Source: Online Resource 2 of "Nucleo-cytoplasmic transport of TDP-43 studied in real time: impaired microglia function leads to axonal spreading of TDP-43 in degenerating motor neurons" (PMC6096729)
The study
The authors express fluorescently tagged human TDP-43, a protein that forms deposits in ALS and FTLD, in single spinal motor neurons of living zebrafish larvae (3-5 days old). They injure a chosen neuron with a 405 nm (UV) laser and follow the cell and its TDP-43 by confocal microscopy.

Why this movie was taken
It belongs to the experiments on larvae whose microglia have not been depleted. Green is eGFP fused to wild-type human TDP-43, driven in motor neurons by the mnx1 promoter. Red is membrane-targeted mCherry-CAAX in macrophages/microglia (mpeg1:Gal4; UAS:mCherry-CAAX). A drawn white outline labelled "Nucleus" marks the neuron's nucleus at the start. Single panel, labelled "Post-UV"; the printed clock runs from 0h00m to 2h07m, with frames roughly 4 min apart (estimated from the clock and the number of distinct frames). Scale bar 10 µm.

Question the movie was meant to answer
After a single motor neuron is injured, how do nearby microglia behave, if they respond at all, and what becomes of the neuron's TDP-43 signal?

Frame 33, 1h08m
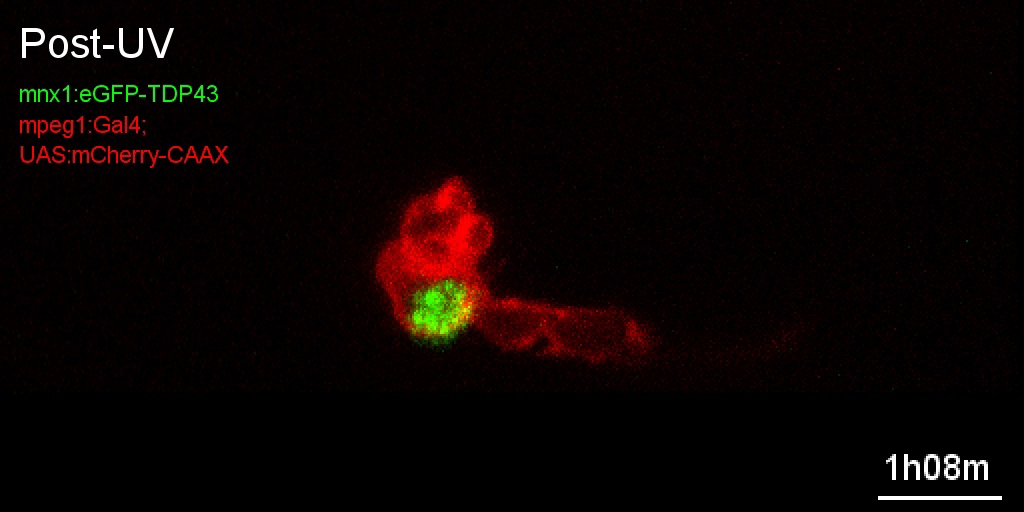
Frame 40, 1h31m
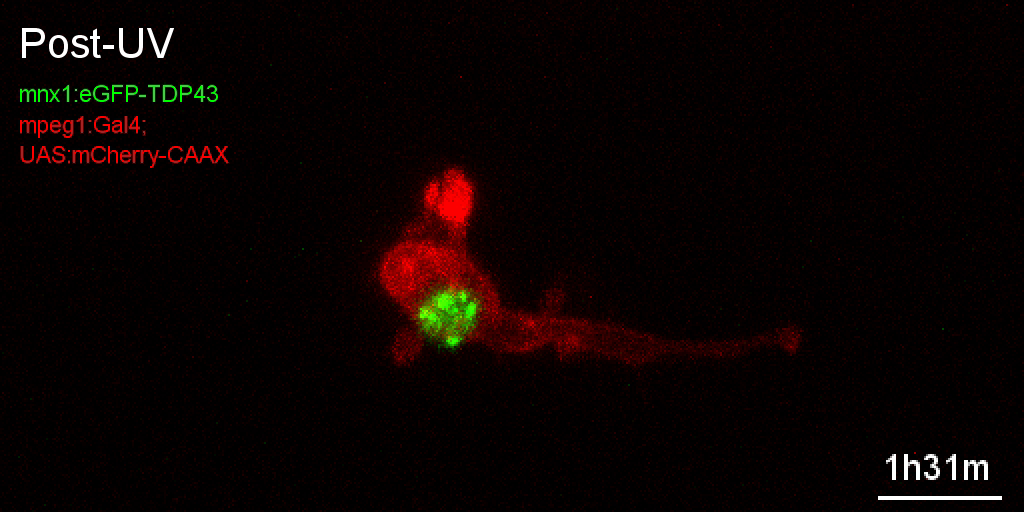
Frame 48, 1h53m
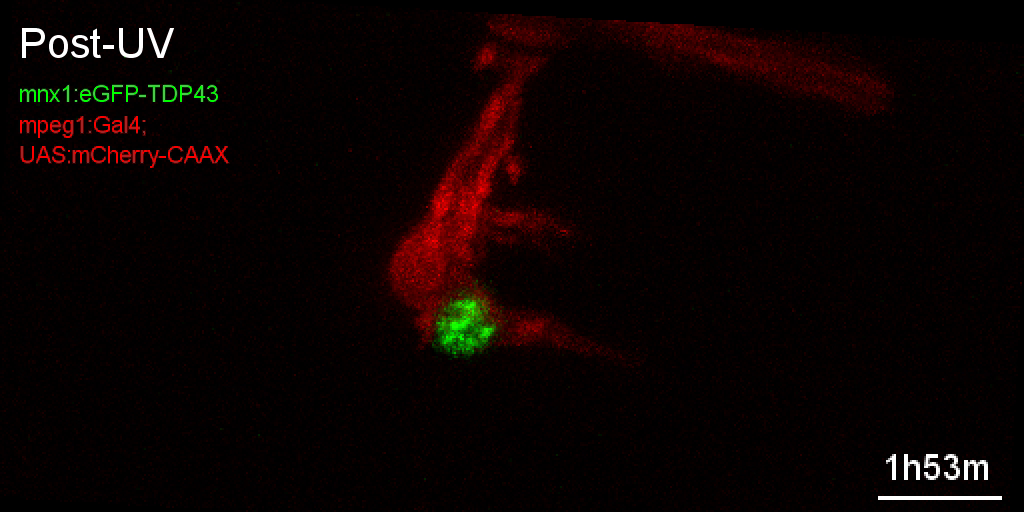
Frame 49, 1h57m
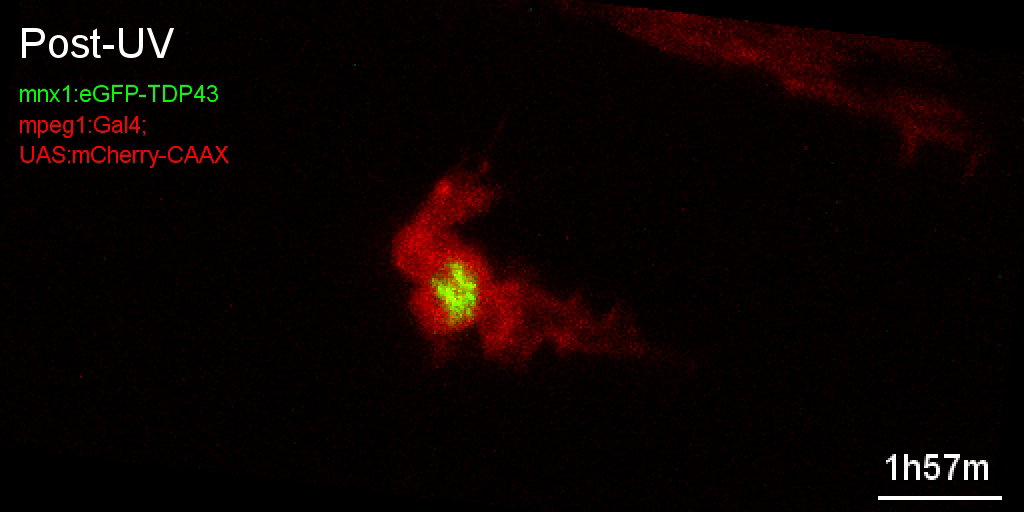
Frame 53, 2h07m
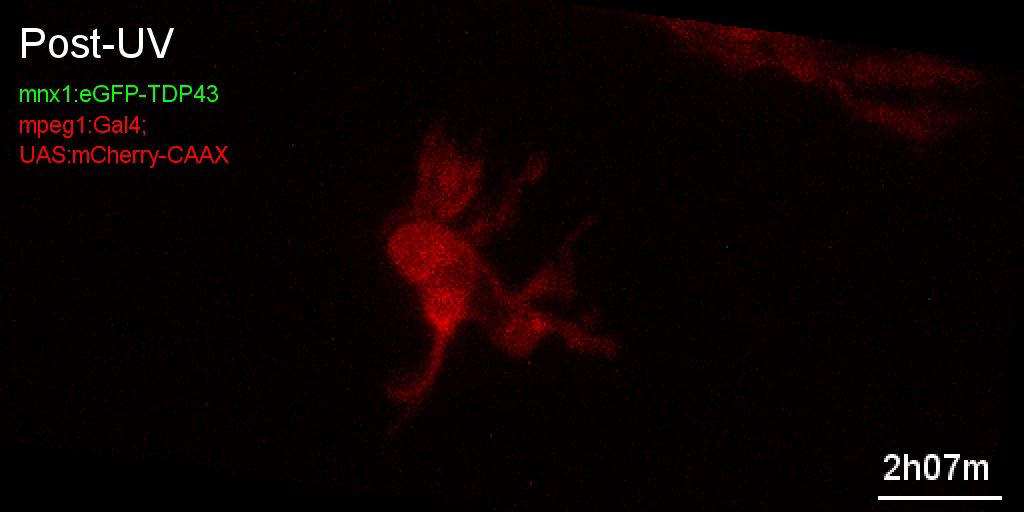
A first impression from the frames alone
Nuclear eGFP-TDP-43 disappears in one frame interval, right after the fullest microglial enclosure. Seen: eGFP-TDP-43 is bright and clumped at 1h57m, nearly absent at 2h00m, and does not return by 2h07m. Before this it survived about an hour of contact with only slow fading. The microglial membrane at the site stays visible and forms a smooth body over the spot. Known: eGFP dims in acid, and phagosomes acidify after sealing. Inference: the step may report sealing plus fast acidification, so apparent clearance could be quenching while TDP-43 persists. Alternatives are nuclear rupture with dilution, or the nucleus moving out of the imaged depth. Bleaching is unlikely because the earlier loss was gradual.

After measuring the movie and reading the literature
Engulfed neuron's green TDP-43 vanishes within four minutes
In the one engulfed neuron shown, the green tag on TDP-43 drops by about 99% within one 3-4 minute frame after a microglial cell draws the nucleus in, an event the authors themselves report and attribute to acid in the digestive compartment, without testing it.

Untested first: nothing here reports acidity, sealing or the amount of TDP-43 protein. The cause is inferred, from one event.

That event is real. At 1h57m the motor neuron's nucleus carries bright, clumped eGFP-TDP-43; at 2h00m about 1% remains, and at 2h04m and 2h07m nothing above background and red bleed-through. Earlier decline was smooth, 0.23% per minute before the microglial cell arrived and 0.85% per minute during contact, while the nucleus shrank. The green channel kept the same background and bleed-through after the step, so it was neither switched off nor rescaled.

The frame before matters. Between 1h53m and 1h57m the nucleus moves about 2.8 µm towards the microglial body, elongates and becomes covered in red, yet total green falls only 4%. Being pulled in precedes darkness. Covering alone is not enough: the projection shows full coverage at 1h03m too, with no loss. The faint residue at 2h00m lies mostly inside the microglial outline.

None of the five other movies opened shows completed engulfment of its target, so repetition could not be tested. In the one movie with contact but no death, green persisted, although its display level jumped twice. In four of four microglia-depleted movies green stayed visible for many frames, but one lost 60% of thresholded green in a single step, and Fig. 5 shows a nucleus spreading without a strong core. Rupture is therefore a live rival. Spread within the microglial outline would have been easily visible (18 grey levels expected, 0.31 seen); very wide spread, or exit from the imaged depth, cannot be excluded.

I favour completed uptake and fast phagosome maturation, with acid dimming of eGFP, as shown elsewhere with a tandem probe. But dimming at ordinary phagolysosomal pH should leave a few per cent, and the display ends near zero. Clipping, lower pH or protein destruction could explain that. Whether TDP-43 persists cannot be told from this movie; 'apparent clearance may be dimming' is a fair caution, not a finding.

It is also not new. The source paper says the fluorescence 'was lost rapidly (between frames, < 4 min) in the microglial phagosome, likely due to lysosomal fusion and rapid acidification', and Fig. 3 prints 1h57m beside 2h00m. Its Discussion already asks about the fate of TDP-43 after uptake. What this check adds is size, order and rate. The open point, whether TDP-43 outlives its green tag, needs an acid-stable tag and bafilomycin.

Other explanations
1. Nuclear rupture and dispersal, about 11%. For: in microglia-depleted Online Resource 5, thresholded green fell to 0.40 in one frame step and peak to 0.49 in another; Fig. 5 shows a nucleus losing its form and spreading through the cell body without a strong core, so a lasting core is not universal; spread over a 200-px disc would be only 2.8 grey levels and could be clipped. Against: green stayed visible for many frames in 4 of 4 microglia-depleted movies opened (Online Resources 4-7); spread within the microglial outline would give 18 grey levels against 0.31 seen, and in a 100-px disc 11 against 0.22.
2. Proteolysis or denaturation as the sole cause, about 8%. Cannot be separated from acid here; the speed for a whole nucleus makes it less likely.
3. Nucleus leaving the imaged depth, about 5%. For: no stack, drifting sample. Against: small registration shift at the step, microglial body at that site still visible.
4. Bleaching, setting change or splice, about 1%. Against: background and bleed-through unchanged, slope under 1%/min, frames 48-51 distinct. Note that Online Resource 3 does show display jumps, so such changes occur in this data set.

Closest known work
PMC6096729 (source, opened): nearest; same event, timing and proposed mechanism. Left as new here: only the size of the step, its order after a signal-conserving pull inward, and the rates.
PMC4553390 (opened in extracts): same spinal UV-ablation system; engulfment of debris within 20-30 min, phagosome-like structures, later disappearance of AnnexinV label attributed to degradation; not TDP-43.
PMC11024195 (opened in extracts): eGFP half of a tandem probe dims with acid in microglial phagosomes; warns that dimming is not proof of degradation; not TDP-43 in zebrafish.
PMC13125305 (opened in extracts): zebrafish microglial phagosome acidification and cathepsin B in the tectum.
PMC9674339 (opened, no match to my words): only the abstract used, on microglia engulfing one neuron at a time.

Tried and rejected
Bleaching. Change of green gain or blanked channel: rejected by unchanged background and bleed-through. Duplicate or spliced frames: duplicates exist (31/32, 46/47, 51/52) but 48-51 are distinct. Red bleed as the residue: about 0.2 grey in bright red against 0.86 at frame 50. Dilution within the microglial outline. Red coverage as a sealing marker: rejected, full at 1h03m too. 'A pyknotic core always remains without microglia': rejected as too strong, since Fig. 5 shows a diffuse end state. Online Resource 3 as a clean intensity control: weakened by its display jumps.

